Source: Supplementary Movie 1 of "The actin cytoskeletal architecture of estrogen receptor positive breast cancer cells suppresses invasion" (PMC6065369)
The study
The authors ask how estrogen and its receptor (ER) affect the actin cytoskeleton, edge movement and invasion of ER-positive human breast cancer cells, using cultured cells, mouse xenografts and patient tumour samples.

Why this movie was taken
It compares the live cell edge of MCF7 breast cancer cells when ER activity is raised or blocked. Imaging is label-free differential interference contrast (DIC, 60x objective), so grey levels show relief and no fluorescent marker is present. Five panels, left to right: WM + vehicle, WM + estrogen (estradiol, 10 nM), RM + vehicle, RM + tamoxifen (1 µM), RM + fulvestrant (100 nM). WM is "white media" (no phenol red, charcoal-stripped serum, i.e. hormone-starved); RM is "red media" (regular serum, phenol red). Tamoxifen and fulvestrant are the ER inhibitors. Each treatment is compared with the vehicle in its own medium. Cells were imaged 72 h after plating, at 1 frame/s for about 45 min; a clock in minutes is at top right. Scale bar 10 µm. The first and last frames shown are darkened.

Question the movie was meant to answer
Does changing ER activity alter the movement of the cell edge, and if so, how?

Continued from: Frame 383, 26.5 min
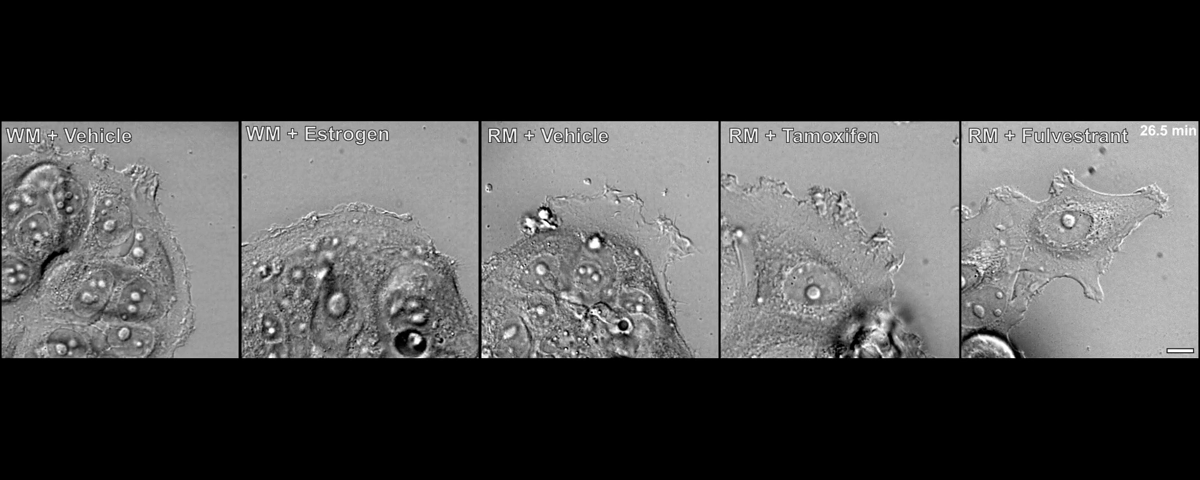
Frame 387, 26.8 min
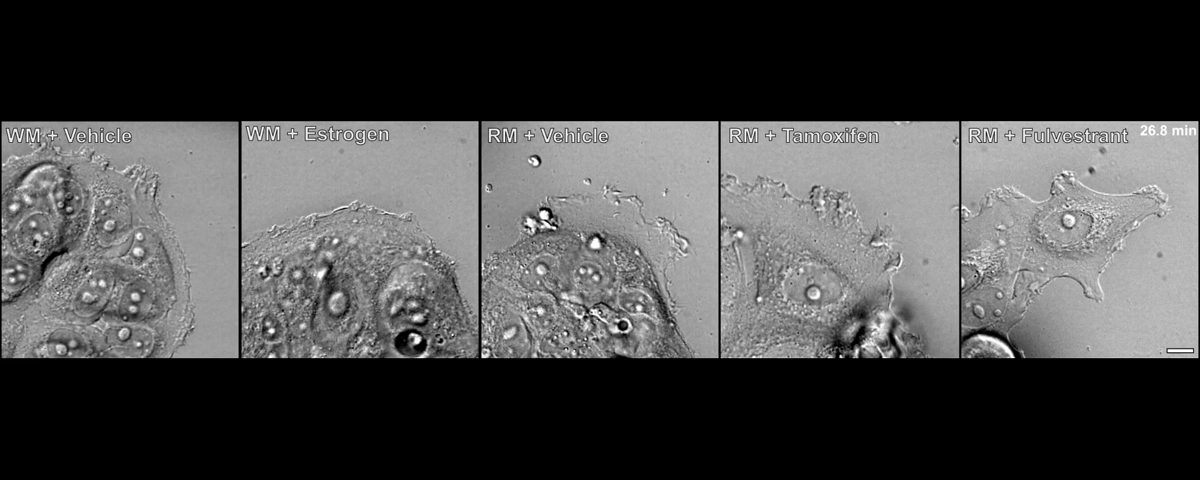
The cells hold their edges in place over these roughly 20 seconds and only refold membrane that has already protruded. In the tamoxifen cell, the pointed flap nearest the floating body spreads into a rounded fold with a crescent rim. The compact knot next to it sprouts a fringe of fine spikes, while the larger frilled band keeps its place. Neighbouring ruffles can therefore change in different ways at once, which suggests that actin assembly and membrane folding are controlled locally along the rim rather than by the whole cell in step, though DIC shows no actin.

On the front of the red-media vehicle cells, a small cluster of spikes briefly looks longer and then draws together, and the curled rim of the side flap thickens, but the lamella behind stays put. The round body arriving beyond this front is drifting material, not a cell response. The fulvestrant cell remains quiet on its far side with its corners held, and the starved vehicle and estradiol margins make only small changes. The tamoxifen rim changes most over this short window, but one cell in one interval is weak evidence for an ER effect.

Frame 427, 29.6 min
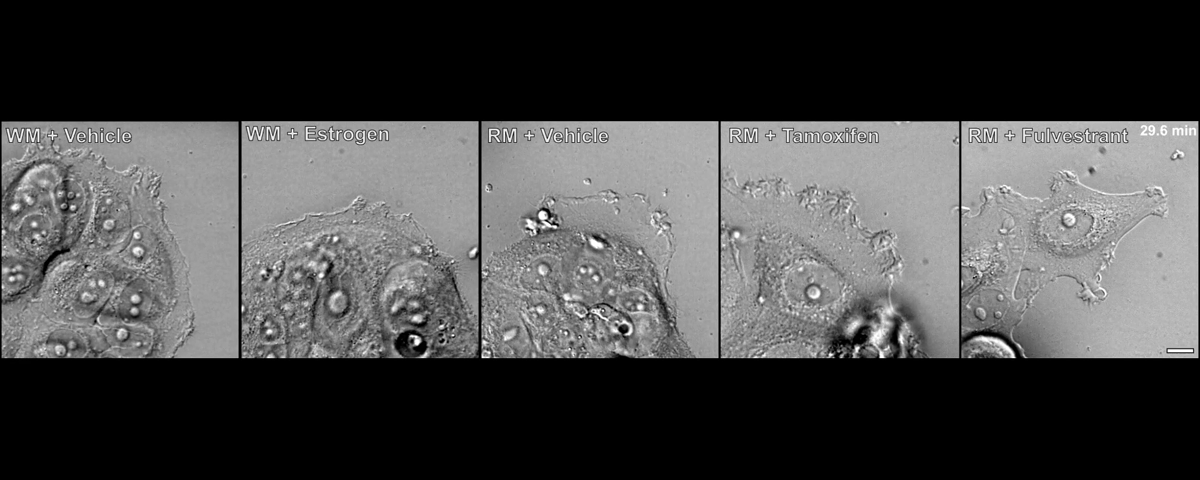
The tamoxifen cell shifts its ruffling along the rim. The crescent-rimmed fold near the floating body draws together by about 27.8 min, and that stretch then carries bulky, frilled ruffles. Farther along, the large band breaks into smaller tufts and fringes a stretch that had been nearly bare, so by 29.6 min much of the rim is frilled; that newly fringed stretch reaches about 2 µm farther out, while the rest holds its place. Local actin assembly with poor anchorage still explains most of this, though DIC shows neither.

The fulvestrant cell's quiet phase ends at the former process: its end rounds out from about 28.6 min, then folds into a rough cap by 29.6 min. Ruffling thus returns to a held corner, probably because adhesions there outlast each burst.

The red-media vehicle cells change their outline. Their side flap is taken back and compacts, leaving a thinner, smoother margin below, while the front spreads straight across the notch between itself and the flap, a local gain of several micrometres. Fine spikes appear beside the attached debris. The estradiol margin raises a small peaked ruffle. Controls therefore gain and lose ground locally as well, although the inhibitor-treated ruffles still look bulkier.

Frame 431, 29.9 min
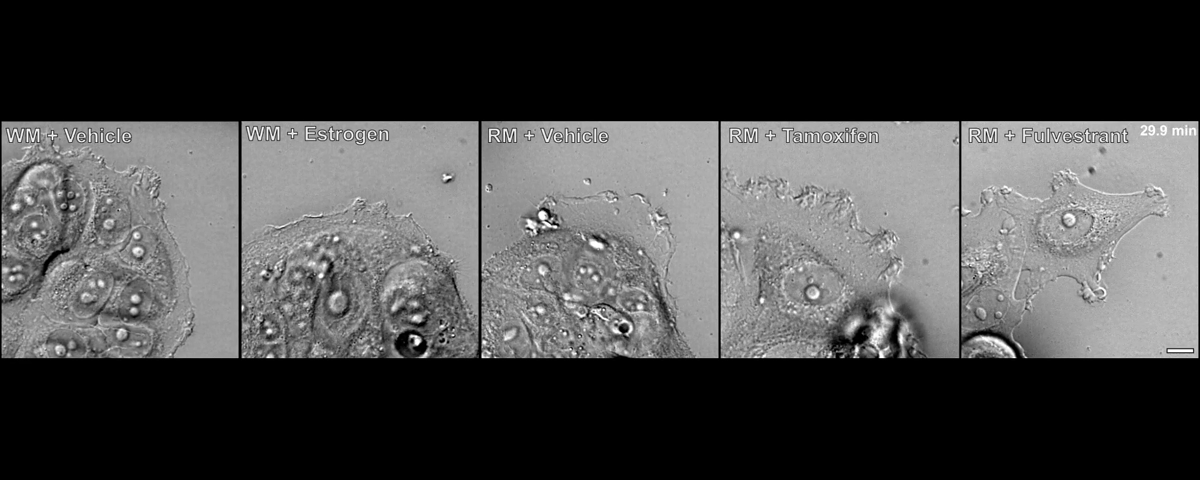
The cells mostly hold their edges over these roughly 18 seconds, and only ruffled membrane changes shape. In the tamoxifen cell, the bulky, frilled knot nearest the floating body flattens and loosens, while the smaller fold just below it thickens; the lamella behind them does not advance. This again points to ruffling controlled locally along the rim, with actin assembly and folding probably rising at one site as they fall at the next, though DIC shows no actin.

The fulvestrant cell's far corner keeps its two small ruffles, and the smooth concave arcs on either side stay in place. That steady shape fits tension held between anchored points. The looped cap on the former process becomes slightly more compact without its end moving out. The red-media vehicle and white-media cells show no clear change, and the bodies crossing the estrogen and fulvestrant fields are drifting debris. This interval adds nothing to the ER comparison.

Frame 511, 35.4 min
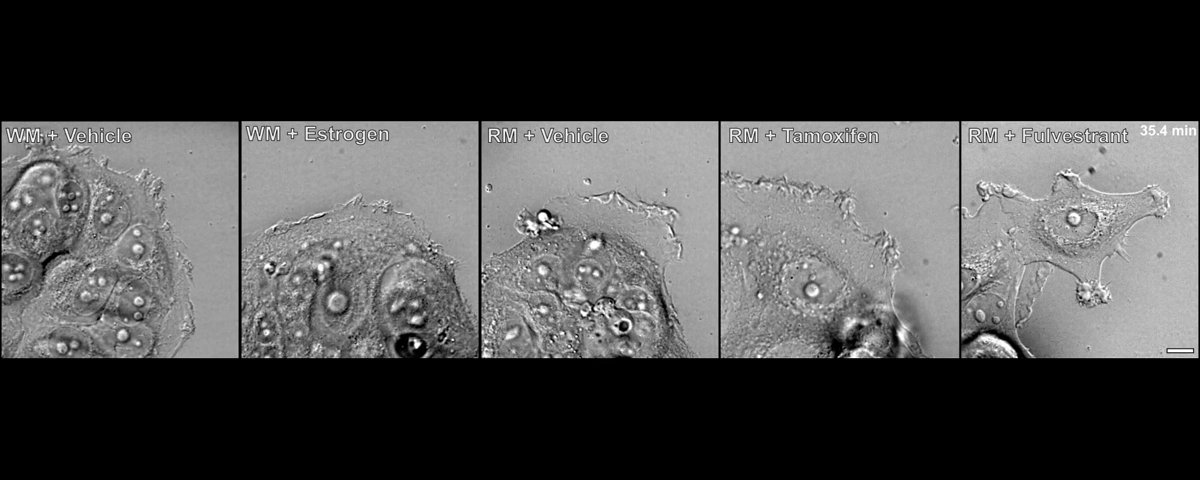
The tamoxifen cell gathers and fuses ruffles at one stretch of rim without moving that stretch outward. The two frilled knots near the floating body round up into compact balls by 31.7 min, join by 32.6 min, and then flatten into one elongated, frilled band. The edge toward the next tuft remains thin and smooth. Retrograde flow and contraction probably compact the poorly anchored membrane before actin assembly spreads it again, though DIC shows neither. At the other end of the rim a continuous row of tufts fills a former indentation and gains about 2 µm.

The fulvestrant cell builds the cap on its former process into a bulky ruffle by about 32.6 min, then packs it into a rosette on a narrow neck between taut arcs. Membrane therefore piles up at a corner that is probably still held by adhesion. Folds also return to the flank facing the neighbours and to the notch between the cells.

The red-media vehicle cells roll part of their front inward over the lamella at 31 to 33 min, then raise a new long, frilled fold by 34.4 min. This weakens my reading that inhibitor-treated ruffles are consistently bulkier. The starved vehicle's quiet side margin starts to throw up spiky folds from about 34 min, while the estradiol margin keeps shallow ruffles.

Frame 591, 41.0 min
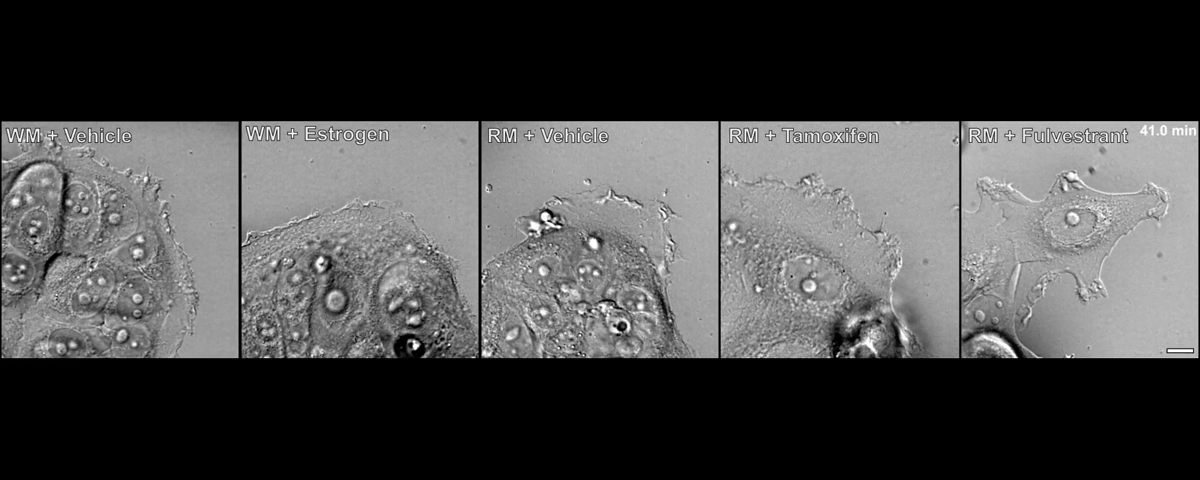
The tamoxifen cell repeats its gather-and-respread cycle at the same stretch of rim in about five minutes, with almost no net gain there. The elongated, frilled band splits by 36.4 min, then its upper part rounds into a compact knot by about 38 min while the rim below thins. A second ruffle starts on that thinned rim, thickens by 40.0 min and joins the knot, restoring a long band near its old outer limit. Actin assembly probably restarts beside compacted membrane that adhesions failed to hold, though DIC shows neither. Elsewhere on the same rim, two stretches creep out by 2 to 3 µm, so cycling and slow advance occur side by side.

The fulvestrant cell unpacks the rosette on its former process into a smaller fold, with the corner still held, while a ruffle in the notch facing its neighbour lengthens. So the rosette was another passing accumulation.

The red-media vehicle's front fold thins and becomes patchy as its side flap stays active. The starved vehicle's side margin fills with a continuous row of small folds and holds it, while the estradiol margin loses its small peak and flattens. The white-media pair now differs clearly in how much it ruffles, in the direction expected if ER activity damps ruffling, though each is a single field.

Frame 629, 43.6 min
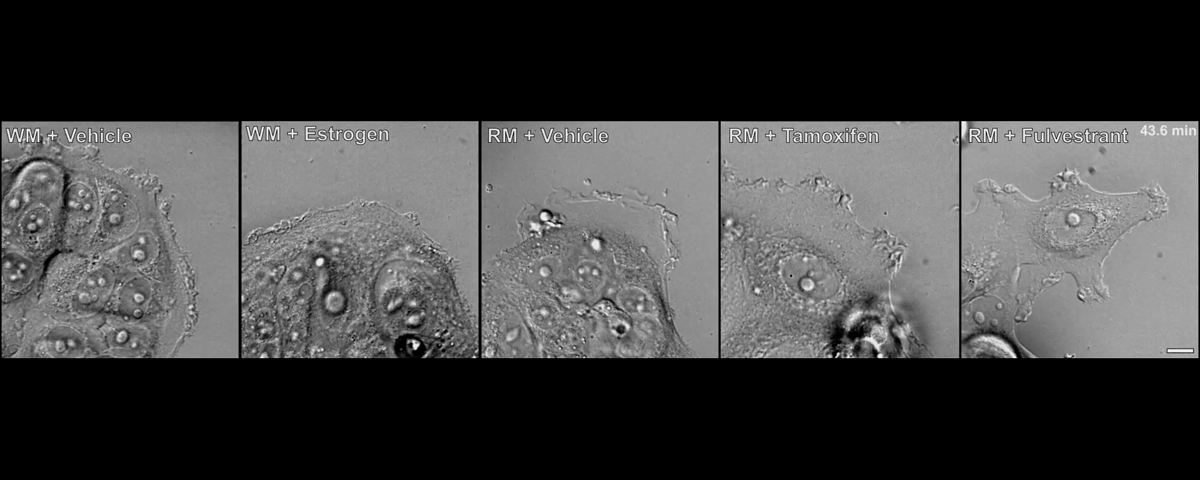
The fulvestrant cell restarts protrusion beside older ruffles while its corners stay held. On the flank facing its neighbours, the long fold gathers inward. From about 43.2 min a thin, smooth sheet fans out from its outer end, while the fold behind packs into a small knot. Actin probably pushes out fresh lamellipodium there while older, poorly anchored membrane is compacted, though DIC shows neither. At the top corner, the bulky ruffle loosens by about 42.2 min, draws into a short ridge by 42.8 min, then regrows as a clumped fold with fine spikes, perhaps bundled actin. The smooth arc between these two sites barely moves, consistent with tension between anchored points.

The tamoxifen cell gathers its long band into a knot near the floating body, leaving a thin, smooth rim above it. In the red-media vehicle cells a thin sheet slips out ahead of the front fold, which thins behind it. The starved vehicle keeps its row of side folds and the estradiol margin its shallow ones. The red-media vehicle and tamoxifen rims change about equally here, so this short window does not separate inhibitor from control.

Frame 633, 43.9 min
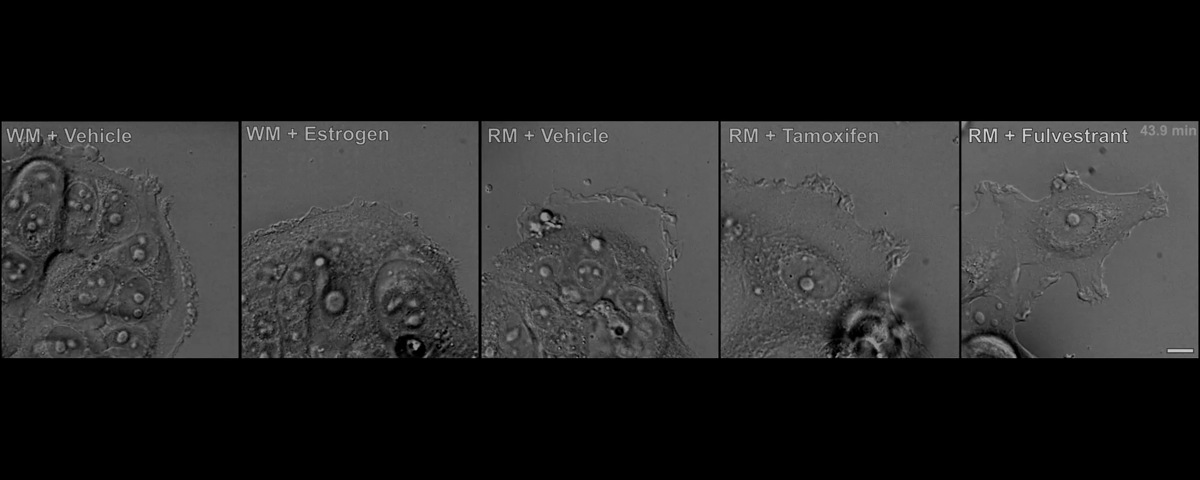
The fulvestrant cell still protrudes on a small scale, now along an arc under probable tension. Midway between the far corner and the former process, a slight unevenness in the edge thickens within about 18 seconds into a compact fold, with no clear outward gain. The ruffle on the former process refolds and keeps a few short spikes, and both corners hold. Actin assembly can probably start between anchored points as well as at them, though DIC shows neither actin nor adhesions. The tamoxifen, red-media vehicle and starved vehicle cells refold existing ruffles, and the estradiol margin keeps low folds; the dimming is a fade.

So far, most protrusions have folded back and travelled inward, but some ground has been kept: about 4 µm on average along the tamoxifen rim, about 2 µm along the estradiol margin and less than 1 µm along the starved vehicle's. Net advance therefore does not follow ER activity. Ruffling does so better: folds move inward slowest and stay shallowest under estradiol, and are fastest and deepest under tamoxifen. That would fit ER restraining ruffling, although the red-media vehicle also ruffles strongly. Edge measurements across many cells would be needed.

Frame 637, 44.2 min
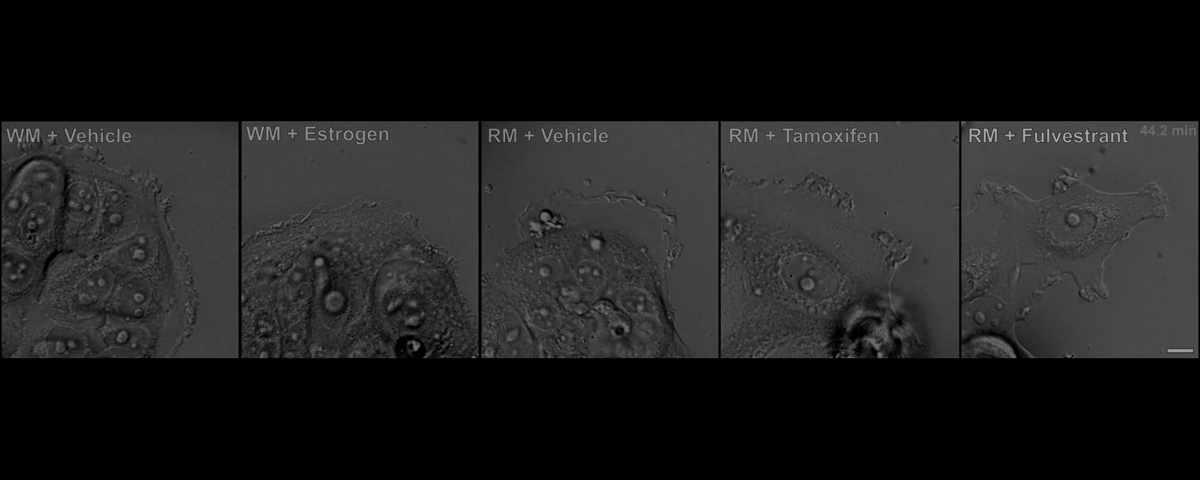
The fulvestrant cell's newest protrusion, on the arc below the far corner, stays as a compact fold without gaining ground. Over about 18 seconds it becomes more sharply bounded at the same place, and the stretch between it and the corner becomes smoother. At the corner itself, the ruffled front refolds, but its outer limit and the taut arc on the other side stay put. This fits a brief burst of actin assembly whose membrane is poorly anchored and piles up on the spot, while adhesions probably hold the corner; DIC shows neither, and the fading image makes thin folds harder to judge.

The tamoxifen cell reshapes the knot near the floating body, and the red-media vehicle and starved vehicle cells only refold ruffles they already carried. The estradiol margin shows no clear change. This short addition leaves the comparison as it was.

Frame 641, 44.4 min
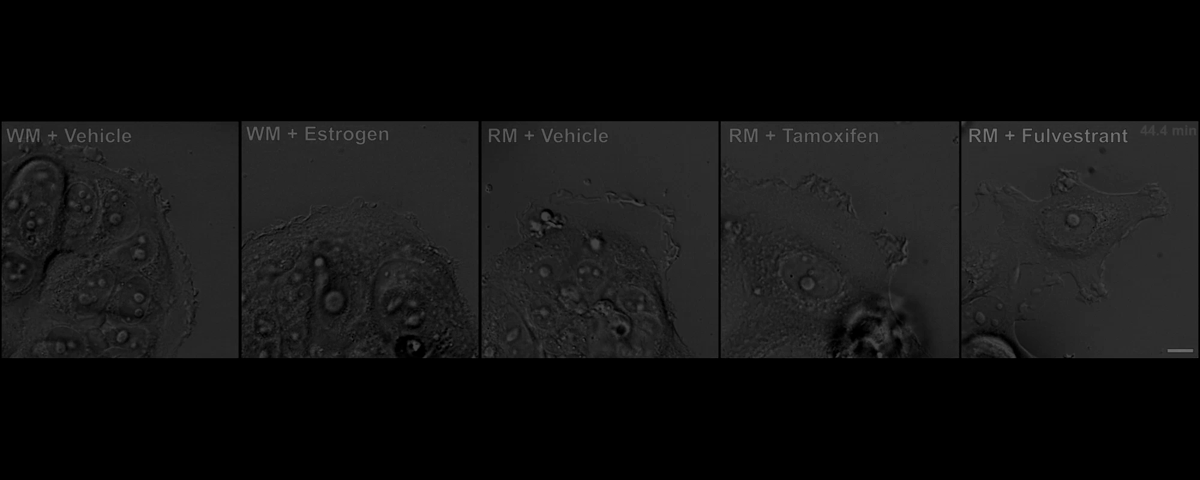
The fulvestrant cell keeps refolding membrane at a far corner that does not clearly advance. Over about 12 seconds the small points on its front are lost and the front becomes rounder, with low ridges behind it, while the taut arc leading to the top corner stays in place. On the arc below, the compact fold is still distinct at 44.3 min and then lengthens and thins to a narrow ridge lying along the edge. Poorly anchored membrane is probably being laid back or drawn in faster than new actin pushes it out, with adhesions holding the corner underneath; DIC shows neither.

The tamoxifen cell reshapes the knot near the floating body without moving its rim. The red-media vehicle's side flap refolds slightly, and the white-media cells show no clear change, although the deepening fade could hide thin folds. The ER comparison is unchanged.

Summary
MCF7 edges work as a contest. Actin polymerisation pushes membrane out, while retrograde flow and myosin draw it back where adhesions hold poorly; DIC shows none of these molecules, only their probable result. In every condition most ruffles arose at the rim and travelled inward, but some edges also kept ground. The fulvestrant cell raised flaps along its arcs by 1.1 min. A sheet sweeping along one arc widened its tapering process by 3.6 min, and the process narrowed again by 11.7 min. It then ruffled in bursts that moved from site to site, including the contact with its neighbour (19–25 min) and a rosette on the former process (35.4 min), while its corners held. The tamoxifen cell gathered, fused and respread bulky ruffles along a broad lamella, and its rim crept out about 4 µm on average, in local steps (6–12 and 24–27 min). The red-media vehicle cells ruffled strongly throughout and filled a notch in their front by 29.6 min. The starved vehicle cells ruffled all along one shoulder, and also along their side from about 34 min. The estradiol margin stayed shallowest, yet crept out about 2 µm.

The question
Partly. ER activity appears to restrain ruffling rather than net advance. Ruffles moved inward at roughly 1 µm/min under estradiol and mostly 1.5–2 in the starved vehicle, against about 2 in most of the red-media vehicle's margin, 2–3 with fulvestrant and mostly 2.5–4 with tamoxifen. The ruffling zone was also deepest with tamoxifen and shallowest with estradiol. Fulvestrant differs from its vehicle mainly in shape and in bulky ruffles at its corners, with quiet arcs between them. Net advance does not follow ER: the estradiol margin gained more ground than its starved vehicle. The red-media vehicle's ruffles overlap the inhibitor range, each treatment is one field, and the fulvestrant cell has fewer neighbours. Two other movies from the study go the same way by eye: estradiol narrows the active rim in control MCF7 cells and fulvestrant widens it. In T47D cells, acute estradiol instead raised ruffles that peaked at 15–20 min and reversed by 30–60 min (PMC2375059), so the 72 h state is probably a slower response. Kymographs from many cells are needed.

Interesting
Held corners: the fulvestrant cell's corners outlast many ruffle bursts, while arcs between them move little. Fibroblasts confined to square islands also gather focal adhesions at corners and protrude mainly there (PMC3237434). I am fairly sure of the persistence, unsure of the cause. Image paxillin and actin live, then inhibit myosin or cut an arc with a laser.

Local cycles: the tamoxifen cell gathers and respreads one stretch of rim within about five minutes, while neighbouring stretches change differently or advance. Actin regulators may be controlled locally. The behaviour is clear; a regular period is not established. Map edge velocity alongside Rac and Rho biosensors, with Arp2/3 inhibition.

Ruffle speed: estradiol-treated ruffles move inward most slowly and tamoxifen-treated ones fastest. ER-dependent genes might slow retrograde flow or strengthen anchorage. The ranking of these two extremes is clear in this movie; the cause is a guess. Measure actin speckle flow and adhesion lifetime in many cells, with and without myosin inhibition.

